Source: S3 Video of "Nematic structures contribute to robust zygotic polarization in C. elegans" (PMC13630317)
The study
The authors combine live imaging of one-cell C. elegans embryos with a three-dimensional mechanical model of the actomyosin cortex, the contractile layer under the plasma membrane. They ask how the organisation of this layer affects the setting up of the anterior-posterior axis.

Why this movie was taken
It is the live example for the part of the study on where symmetry breaks relative to the long axis of the egg. The embryo is a control, strain GZ1476, dissected from the mother. Magenta shows both GFP::PAR-2 (a polarity protein of the cell cortex) and GFP::SAS-7 (a centriole protein, marking centrosomes); cyan/blue shows NMY-2::RFP (non-muscle myosin). Spinning disk confocal, 60x oil objective, in the plane where pronuclei and eggshell are in focus, one image every 10 s according to the methods. Single panel, no printed clock or scale bar; parts of neighbouring embryos are visible at the edges.

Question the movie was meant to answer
Where do the magenta and cyan signals lie around the embryo relative to its long axis, and does this change over time?

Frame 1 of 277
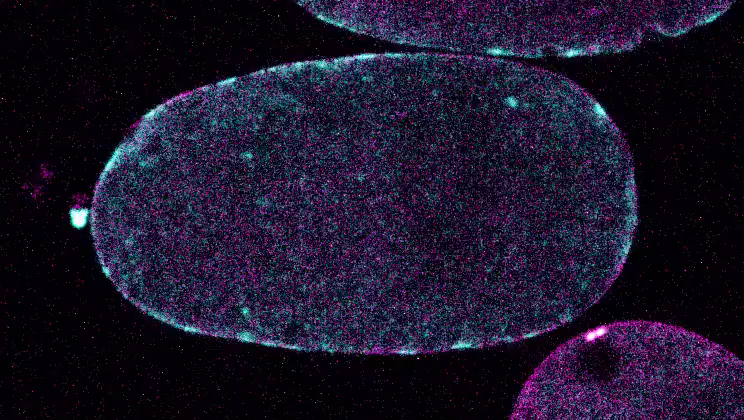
This zygote has not visibly broken symmetry: myosin NMY-2 forms discontinuous patches around nearly the whole cortex, at both ends and along both flanks, while PAR-2 is faint, with only weak cortical stretches and no single domain. No pronuclei can be made out and no SAS-7 spot stands out, so the sperm's centrosomes are probably out of this plane or too dim to see. Together this suggests a cell around the end of meiosis. The bright body just outside one tip is probably a polar body; if so, that tip is the likely future anterior, since the maternal chromosomes usually lie opposite the sperm.

From other work, the cortex is a thin, contractile actomyosin layer that carries anterior PAR proteins at first. Sperm centrosomes, through Aurora A kinase, lower contractility nearby, so cortex flows away, carrying myosin and anterior PARs, and PAR-2 loads onto the membrane left behind. PAR-2 also reports the resulting posterior domain, which sets up the unequal first division.

The test here is where that domain first forms relative to the egg's long axis, and whether it stays there or shifts toward a pole. In this frame neither marker yet defines an axis.

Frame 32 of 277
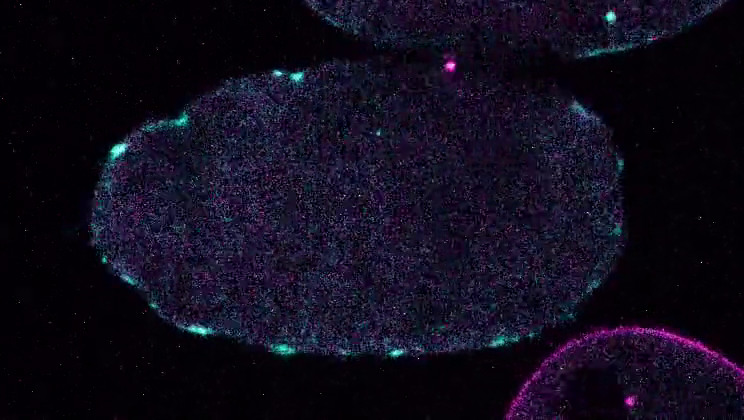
The cortex has become strongly contractile and, in the last minute or so, has begun to flow away from a lateral cue. Over the first minutes the smooth outline ruffled and NMY-2 gathered from patches into discrete foci. The deepest fold opened on one flank near the polar-body tip and has persisted, with myosin in its pit, as expected if local contraction pulls the surface inward.

A faint dark, nucleus-sized body and then a SAS-7 spot, probably the sperm pronucleus and its centrosome, came into view beneath the flank facing the neighbouring embryo. The spot has stayed about two-thirds of the way from the polar-body tip to the opposite end, so the cue sits to the side, not at a pole. NMY-2 foci beyond it slide steadily toward and around the nearer pole, roughly 3% of egg length per 10 s, and foci on the opposite flank move anteriorly. They leave a myosin-poor stretch beside the centrosome. A focus change would not produce this directed movement, so a local drop in contractility is probably already letting cortex flow away while the centrosome has barely moved. PAR-2 has not formed a clear domain there, so polarity is not yet established.

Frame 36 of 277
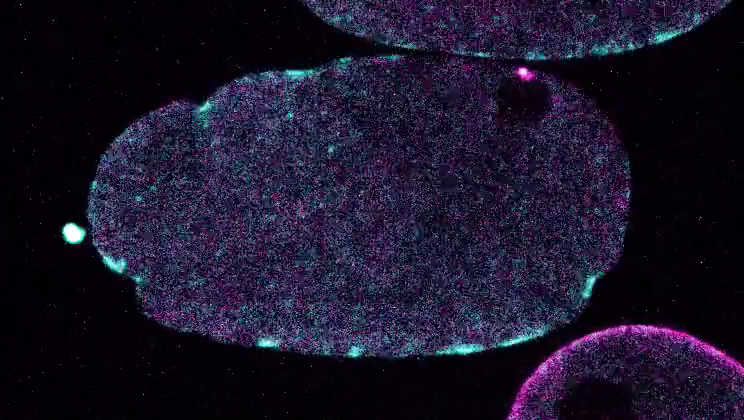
The cue is now moving toward the nearer pole, into cortex that had already begun to flow. In about 40 s the SAS-7 spot slid steadily along the flank, from roughly 67% to 80% of the egg's length from the polar body. The dark body beneath it is now sharp and nucleus-sized, almost certainly the sperm pronucleus, which supports the centrosome identification.

The last NMY-2 foci at this pole slid around it and have gathered in a new myosin-rich fold just beyond, on the opposite flank. On the centrosome's own flank, the myosin edge behind it and a shallow indentation have crept toward the pole too. Cortex is therefore turning around this end, away from the weakened region and into a compressed fold. Because foci were already streaming while the centrosome stayed nearly still, the flow probably comes first and carries the pronucleus along, either by drag from the cortex or through the cytoplasmic flow it sets up; these frames cannot separate the two. The returning polar body indicates a focus shift, but that alone would not move the spot along the flank.

PAR-2 is at most faint at this pole; no definite domain has formed.

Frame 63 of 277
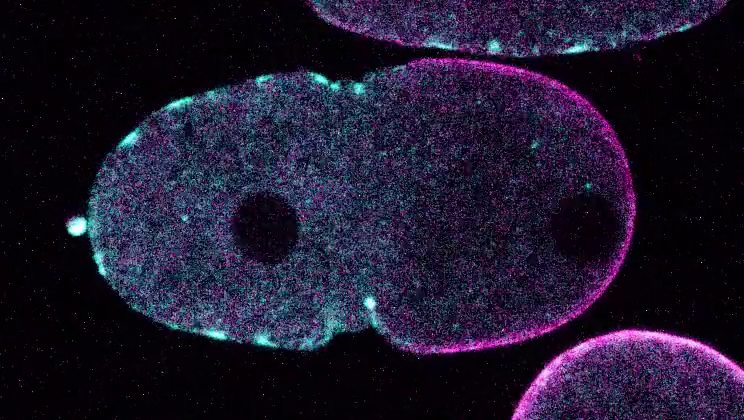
The zygote has now broken symmetry, and its axis has turned into line with the long axis of the egg. Over about 4.5 min the SAS-7 centrosome and its pronucleus slid on to near the pole opposite the polar body, making that pole posterior. PAR-2 first became detectable around the centrosome when it had already reached about 90% of egg length, as a weak patch centred slightly to its side of the pole. It then brightened and spread evenly across the pole into a cap covering the posterior half.

The clearing was lopsided at first. On the centrosome's flank, the NMY-2 edge settled near mid-length early; on the opposite flank, the fold swept from near the pole to about 55% of egg length in roughly 3 min, then slowed as the two edges drew level. This supports cortex sliding around the pole, with PAR-2 probably binding membrane freed of anterior PARs.

Both myosin edges now indent as a pseudocleavage furrow, deeper on the opposite flank. A second nucleus, probably maternal, has come into view in the anterior half. SAS-7 is no longer visible, perhaps out of plane.

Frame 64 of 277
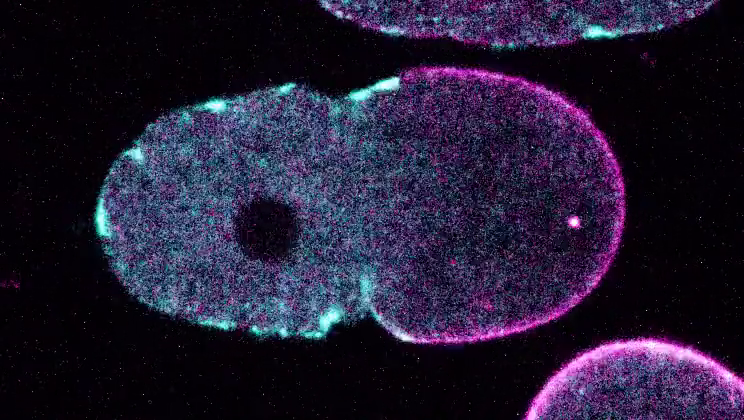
The zygote holds its polarized state over these 10 s; most of what differs comes from a shift in focus to a plane off the cell's middle, since the whole outline is slightly smaller and the polar body and sperm pronucleus have dropped out together. The maternal pronucleus has not moved, so pronuclear migration is not yet visible.

The new plane shows the SAS-7 centrosome again, at about 90% of egg length and over the place where the sperm pronucleus lay. This supports the earlier guess that it had been out of plane, and shows that the cue still sits close to the posterior pole, beneath the PAR-2 cap. It probably rests on the pronucleus's side along the viewing axis; a partner centrosome may lie out of view.

NMY-2 on one flank now meets the PAR-2 edge directly, near 57% of egg length, and the edge on the other flank is almost level. The boundary therefore also runs roughly across the long axis in this section.

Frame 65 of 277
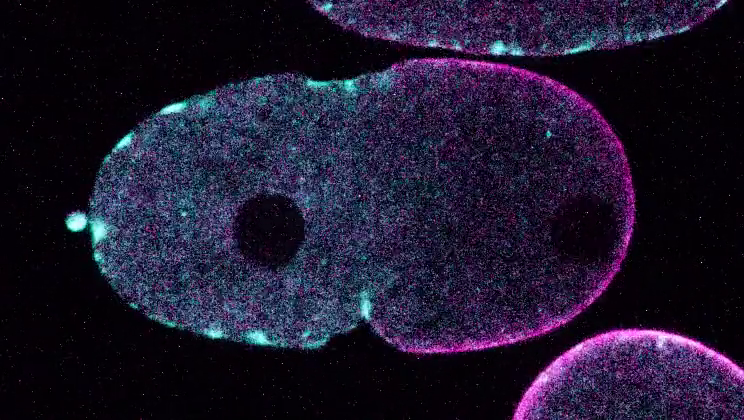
The zygote keeps its polarity aligned with the long axis, and no new polarity step is visible over these 10 s. Focus has returned nearer the cell's middle: the outline is larger, the polar body and sperm pronucleus are back, and the maternal pronucleus shows a wider section, so its apparent growth is not evidence of swelling. It remains about a third of the way along the egg, with no clear sign of migration.

The sperm pronucleus sits close beneath the posterior PAR-2 cap, where the SAS-7 centrosome lay in the previous plane. Their swap with focus strengthens the idea that the centrosome rests above or below the pronucleus along the viewing axis, rather than having disappeared.

The PAR-2 edges are nearly level on both flanks here, at roughly 55% of egg length, so two planes now agree that the boundary crosses the long axis. NMY-2 still fills the deeper pseudocleavage fold, probably maintaining its inward pull, while the other flank stays broadly and shallowly indented.

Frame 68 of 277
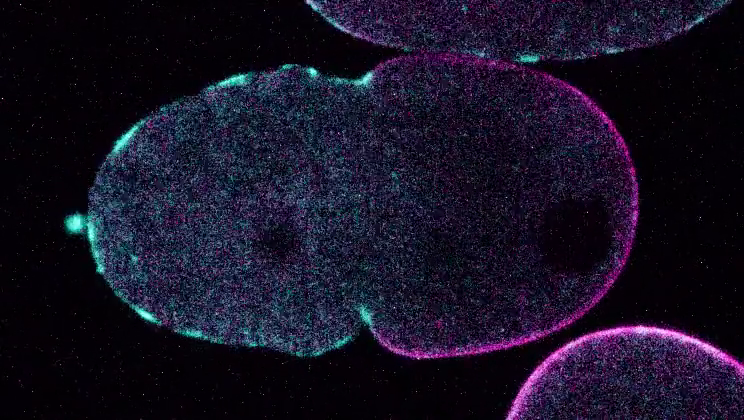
The zygote's axis stays along the egg's long axis, while cortical flow trims the anterior domain a little more and levels its border. On the shallower flank, the NMY-2 edge moved steadily toward the anterior over the last 20 s, from about 55% to 52% of egg length, and piled up into a sharp step with PAR-2 directly behind it. On the opposite flank, the pseudocleavage fold held near 50%. The two sides now nearly match, probably because contractile anterior cortex still pulls on one side while the fold resists further compression on the other. An anterior myosin patch on the moving flank also drifted toward the polar-body tip, as flow would predict.

The sperm pronucleus shows a larger section and slightly more cytoplasm between it and the PAR-2 cap, perhaps the start of its departure. The maternal pronucleus shrinks in section as focus leaves its centre, so it has not broken down; its small displacement is not yet convincing migration. SAS-7 cannot be identified here.

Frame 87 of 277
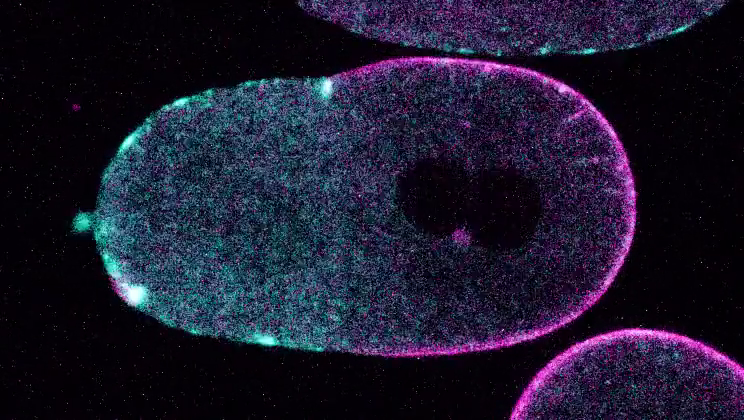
The zygote has moved from polarity establishment into pronuclear meeting, keeping its axis along the egg. Over about 3 min the sperm pronucleus crept forward from roughly 89% to 76% of egg length. The maternal one barely moved at first, then raced from about 35% to 60% in little over a minute and now abuts its partner. SAS-7 lies at their junction, so dynein probably hauled the maternal pronucleus along centrosomal microtubules. The sperm pronucleus's suspected departure is confirmed.

The pseudocleavage furrow peaked and relaxed. The previously shallow flank folded far deeper, but most of that deepening came while the maternal pronucleus was still stationary, so the moving pronucleus did not start it. The fold was deepest as the pronucleus passed and opened afterwards; the opposite fold opened earlier. Both are now nearly flat, presumably because contractility is falling.

The PAR-2 border advanced to about 44% on one flank and 49% on the other, and the posterior cap brightened. Faint inward streaks there may be membrane tubes pulled by microtubules. The bright anterior spot carrying both signals is probably a second polar body entering focus, not a new PAR-2 domain.

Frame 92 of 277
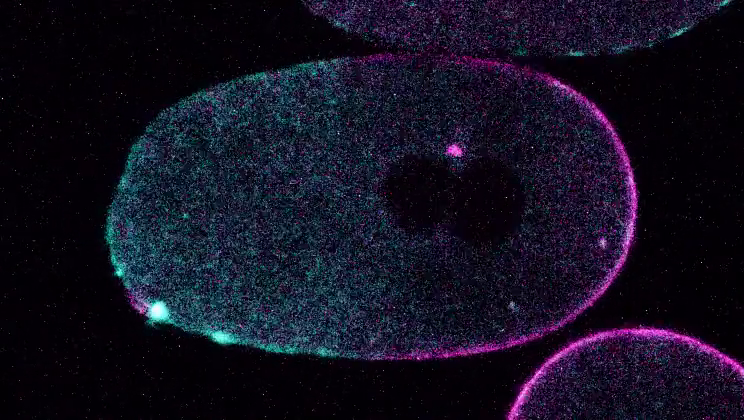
The zygote is leaving its contractile phase with polarity intact, and the joined pronuclei are beginning to move toward the cell's centre. Within about 20 s the remaining pseudocleavage fold opened, and the anterior tip drew back from the still-focused polar body. The relaxing flank probably took up cytoplasm from the tip.

NMY-2 foci then thinned over the anterior, consistent with falling contractility, although a focus change also dims this cortex. The PAR-2 border holds near 45–48%, so the domain no longer needs strong flow to stay put, probably because the two PAR groups exclude each other. The PAR-2 streaks faded, leaving only small internal puncta.

A second SAS-7 spot appeared across the pronuclear junction while the first was still visible, confirming the suspected partner centrosome. The pair lies nearly across the long axis, with no clear rotation yet. The pronuclei shifted about 3% of egg length anteriorly, mostly late; microtubule-based pulling is the likely cause.

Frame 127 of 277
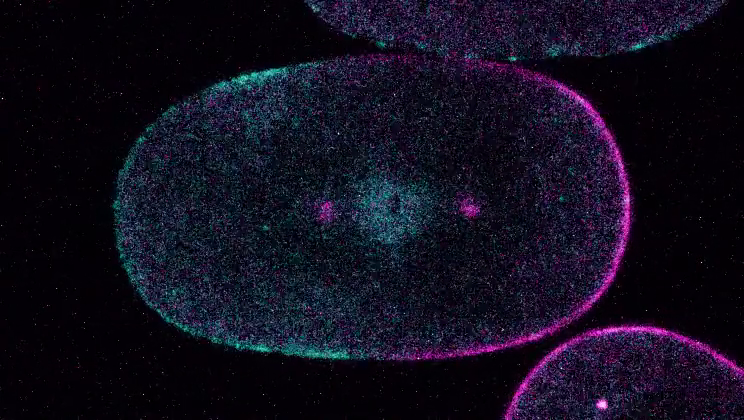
The zygote now fits its division machinery to the PAR axis, building a spindle along the egg and shifting it posteriorly. The pronuclear complex moved from about 65% to 47% of egg length, mostly within the first two minutes, while the SAS-7 pair turned from nearly crosswise to almost lengthwise, probably through dynein pulling on astral microtubules.

The nuclear envelopes then became permeable: NMY-2 signal flooded the dark pronuclei within about a minute. It probably fills organelle-poor space rather than driving the spindle. Two dark lines soon crossed in this haze and stayed together for over a minute: a lengthwise seam, probably remaining membrane between the two pronuclei, and a crosswise line, probably the chromosomes gathering at the metaphase plate. The seam faded first.

The SAS-7 pair has since spread slightly, its midpoint returning to about 55%, as expected if posterior cortex pulls harder (via GPR-1/2 and LIN-5 in other work). Focus loss blurs the current frame, so anaphase is uncertain.

Anterior NMY-2 has re-formed smoother bands along the flanks, so the earlier thinning was temporary. PAR-2 stays posterior, although on the flank away from the neighbour its border has slipped back by a few percent of egg length.

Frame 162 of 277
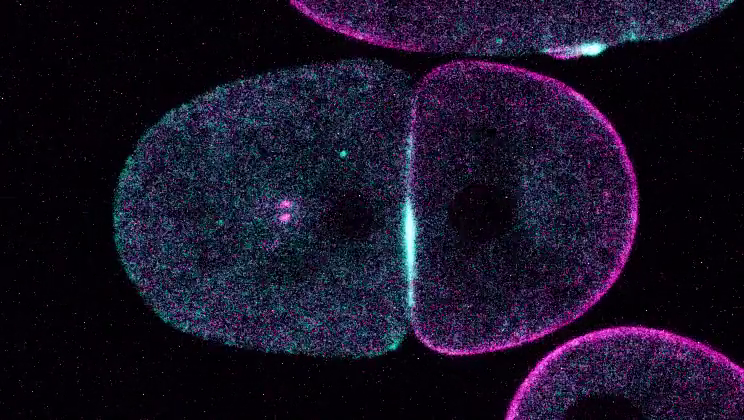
The zygote has divided into a larger anterior AB and a smaller posterior P1, with PAR-2 almost entirely on P1. Anaphase came in the first minute or so: the posterior SAS-7 pole moved from about 69% to 79% of egg length while the anterior one hardly moved. For about a minute and a half the posterior pole also swung from flank to flank, by over a tenth of the egg's width, while the anterior pole swung much less. This rocking supports stronger pulling from the posterior cortex. The anterior pole then drew back to about 35%. The poles resolved into paired SAS-7 spots, probably centrioles disengaging for the next cycle, and dark, NMY-2-excluding nuclei re-formed.

NMY-2 had already banded on both flanks near the PAR-2 border before any indentation, probably under spindle control through RhoA. The furrow then closed lopsidedly: one flank cut deep while the other stayed shallow. The last myosin-rich stretch therefore lies off-centre along the new contact, where it is now narrowing.

The cut crosses the long axis at about 57%, so the aligned PAR axis became an aligned, unequal division. Anterior myosin briefly concentrated at the tip, then faded as division finished.

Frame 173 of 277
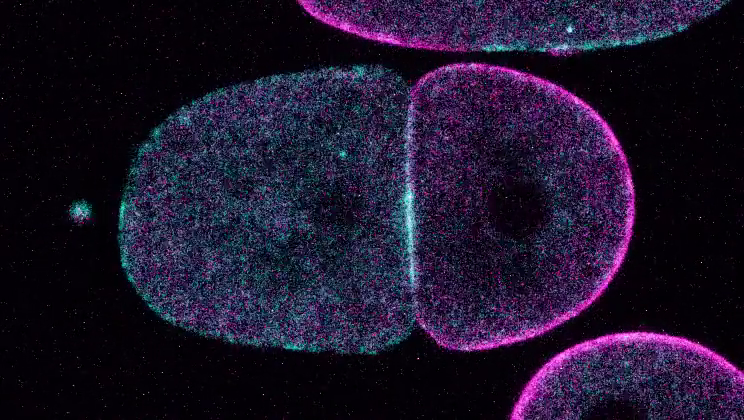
The two daughters are finishing cytokinesis and resetting into interphase, with the unequal PAR inheritance intact. The bright NMY-2 stretch on the new contact became dimmer and more even after the first 30–40 s, leaving a thinner-looking line along the AB–P1 interface. The drop came together with a focus shift, as the polar body appeared and AB's SAS-7 pair blurred. The polar body is still in view and AB's nucleus and SAS-7 pair are still soft, so the original plane has not returned, and loss of ring myosin cannot be told from a change of section.

P1's nucleus drew steadily away from the contact, from roughly a third to nearly half of P1's length, toward the granule-poor haze behind it. That haze probably surrounds P1's centrosomes, so microtubule motors may be pulling the nucleus to them, although no SAS-7 spot confirms this. AB's nucleus moved slightly the other way, toward where its centrosomes lay, but is partly out of focus here.

PAR-2 still outlines P1's outer cortex and leaves AB's bare. The contact's paler tint could mean some PAR-2 there too, but the myosin overlap makes this uncertain.

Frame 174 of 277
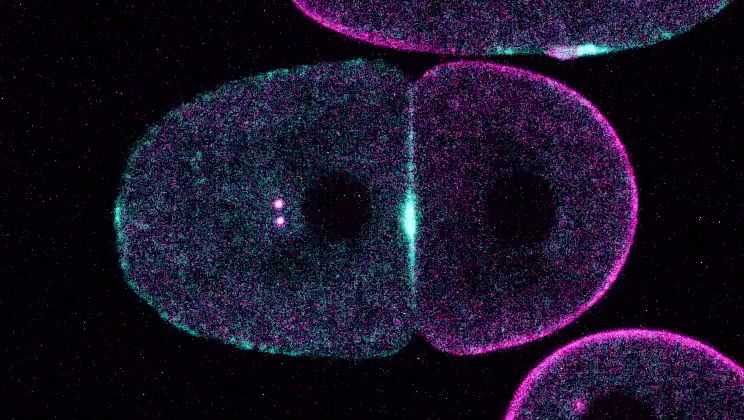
The daughters themselves barely change over these 10 s. Neighbouring embryos gain and lose structures at the same moment and the polar body vanishes, so most of the difference is a change of focal plane.

The new plane shows that ring myosin has not dispersed. A compact, bright NMY-2 deposit remains near the middle of the AB–P1 contact, tapering into a fainter line on each side. It is probably the remnant of the closed contractile ring, perhaps beside the midbody, and the dimmer line in the previous plane was largely an effect of focus.

AB's SAS-7 pair is back, two close spots on the anterior side of its now sharp nucleus, away from the contact. That supports the idea that its centrosomes lay there, and they have not yet moved to opposite sides of the nucleus for the next spindle. P1's nucleus stays near mid-cell, still without a visible SAS-7 spot.

PAR-2 remains on P1's outer cortex and absent from AB's, so the inherited asymmetry holds in this plane too.

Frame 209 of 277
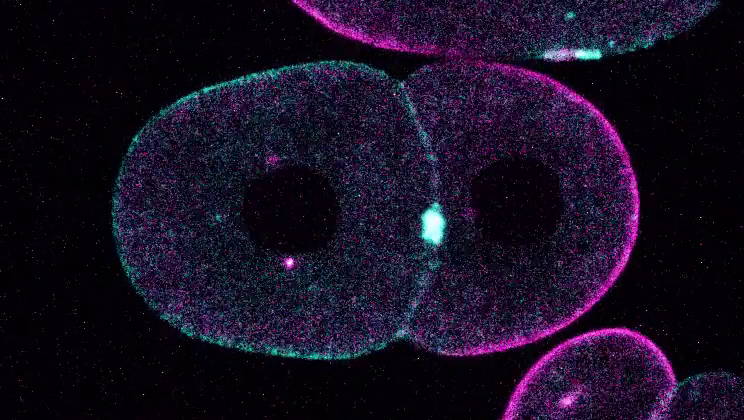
Both daughters are preparing for their next division. Over nearly six minutes their nuclei enlarged, probably through import and chromatin decondensation. AB's nucleus moved anteriorly and expanded until it reached its almost stationary SAS-7 pair, probably drawn along microtubules by dynein. The centrosomes then separated around the nuclear envelope and now flank it on opposite sides, across the egg's long axis, although one is faint and partly out of plane. That fits the crosswise spindle AB normally builds. P1's centrosome positions remain unclear.

The AB–P1 contact stayed nearly flat at first, then bowed into P1 over the last two to three minutes. AB probably has higher pressure or cortical tension; its outer cortex still carries NMY-2, now as a smoother layer after earlier transient patches. P1's nucleus also drifted back toward the contact late on.

On the contact, tapered NMY-2 condensed into a bright compact body, supporting a ring or midbody remnant. PAR-2 remains on P1's outer cortex, brightest posteriorly, keeping the inherited long-axis asymmetry.

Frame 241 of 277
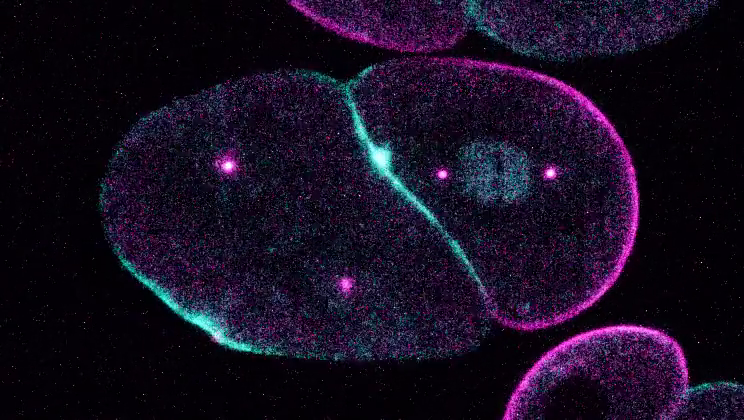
Both daughters have entered mitosis, AB first. AB's nucleus lost its dark outline and filled with NMY-2 haze by about halfway, whereas P1's stayed intact a little over two minutes longer, matching the division delay that PAR-dependent cell-cycle control gives P1 in other work.

P1's SAS-7 pair, now clear, lies along the egg's axis, with one spot initially beside the contact's midbody remnant. Its rotation was not seen; a faint crosswise line suggests chromosomes nearing alignment.

AB's SAS-7 poles have spread apart, probably in anaphase, and its spindle turned from crosswise to roughly diagonal, by about 30 degrees in 40 s. The contact flattened as P1 entered mitosis, gained NMY-2, then tilted: one edge moved anteriorly while AB slid along P1's other flank. The polar body shifted in the same rotational sense, so AB's cortex probably turned with its spindle inside the confining eggshell. NMY-2 now concentrates midway between AB's poles on the outer flank, the likely furrow site, though no ingression is clear.

PAR-2 remains on P1's outer cortex.

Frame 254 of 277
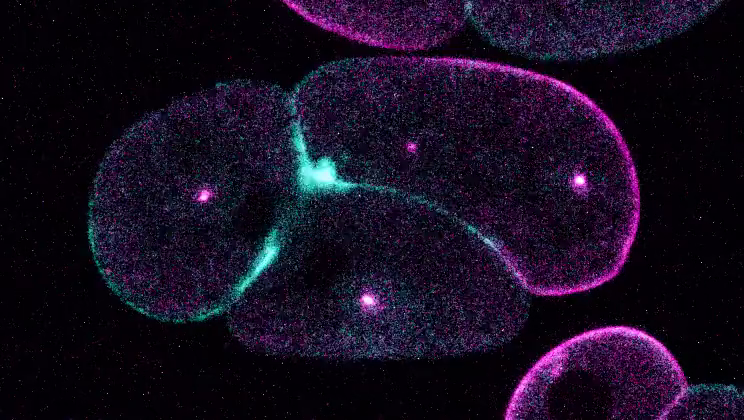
AB is now dividing and P1 has followed it into anaphase. The NMY-2 band predicted to mark the furrow did so: AB's outer flank folded slowly at first, then the myosin-tipped furrow cut much deeper in the last minute or so. Ingression is again lopsided. The furrow heads toward the AB–P1 contact, where NMY-2 around the midbody remnant has spread into a wedge, probably the ring's other side. A faint myosin haze nearly bridges the gap, so closure looks close but incomplete. Dark areas excluding NMY-2 between AB's poles are probably re-forming nuclei.

The posterior AB daughter has slid along P1's flank and the contact has curved around it. In other work, this skew defines the future dorsal side.

P1's spindle haze stretched and faded as its SAS-7 poles separated by over half again, leaving the posterior pole closer to its cortex. That predicts another unequal division, although P1 has no furrow yet. PAR-2 stays brightest at P1's posterior, weak near its anterior corner.

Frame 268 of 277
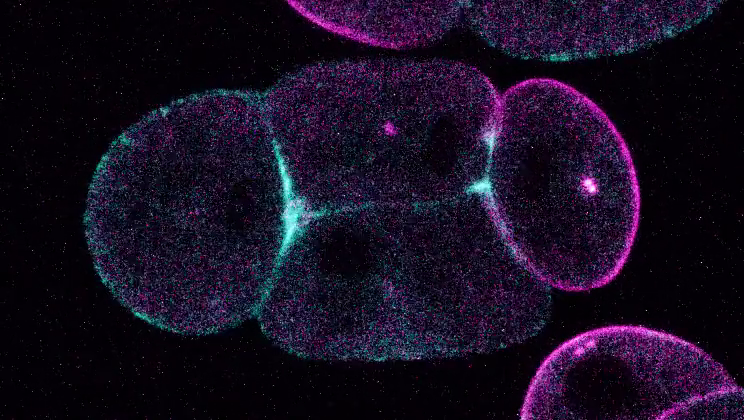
P1 has divided unequally, as its off-centre spindle predicted, and the embryo now shows four cells: ABa, ABp, EMS and the smaller P2. AB's furrow first met the NMY-2 wedge, forming a continuous ABa–ABp boundary within about 50 s, which supports the wedge being the ring's other side; the deposit then shrank.

P1's outer flank was notched by mid-interval and cut deep within about 50 s. Its ABp-facing side made a corner that gathered NMY-2 more slowly. Two myosin foci joined by a thin line now probably mark a ring that is closed or nearly so.

As this furrow formed, PAR-2's anterior edge on the outer flank drew back toward it, probably by cortical flow or local PAR exclusion. P2 therefore keeps most PAR-2, with a remnant on EMS beside the furrow. Nuclei have re-formed in ABa, ABp and EMS.

ABp now touches P2 while ABa does not; in other work, that contact lets P2 signal to ABp through Notch.

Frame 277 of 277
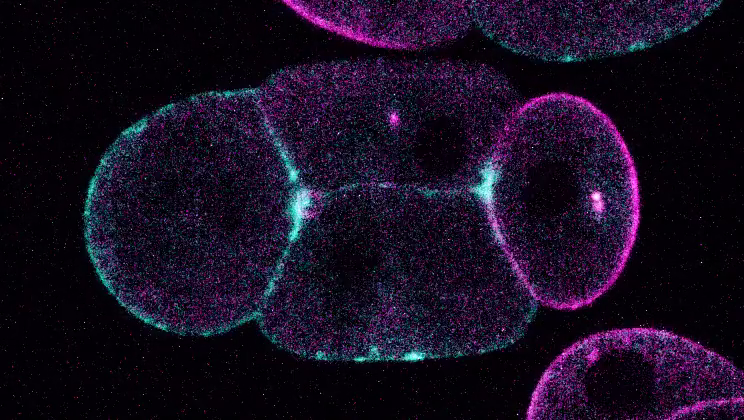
The embryo finishes its second round of divisions: P2 seals off from EMS and resets into interphase. Over about 90 s the two NMY-2 foci on the EMS–P2 contact steadily drew together into one compact deposit, confirming that the ring was closing; it is probably now a ring or midbody remnant. NMY-2 also thinned along ABa's contacts.

P2's nucleus has re-formed, darkening and rounding as its envelope again excludes cytoplasmic NMY-2. Behind it, the SAS-7 spot resolved into two, probably centrioles disengaging for the next cycle.

P2 slid gradually toward ABp's side, probably as new contacts and cortical tension adjusted inside the eggshell. Short-lived myosin foci on ABp's outer cortex suggest renewed pulsatile contractility.

EMS's PAR-2 remnant faded, through loss from the membrane or tilt of the blurred edge, while P2 remains rimmed with PAR-2. A cue first seen on the flank thus led to a pole-aligned domain, whose PAR-2 ends mainly in the posterior-most cell.

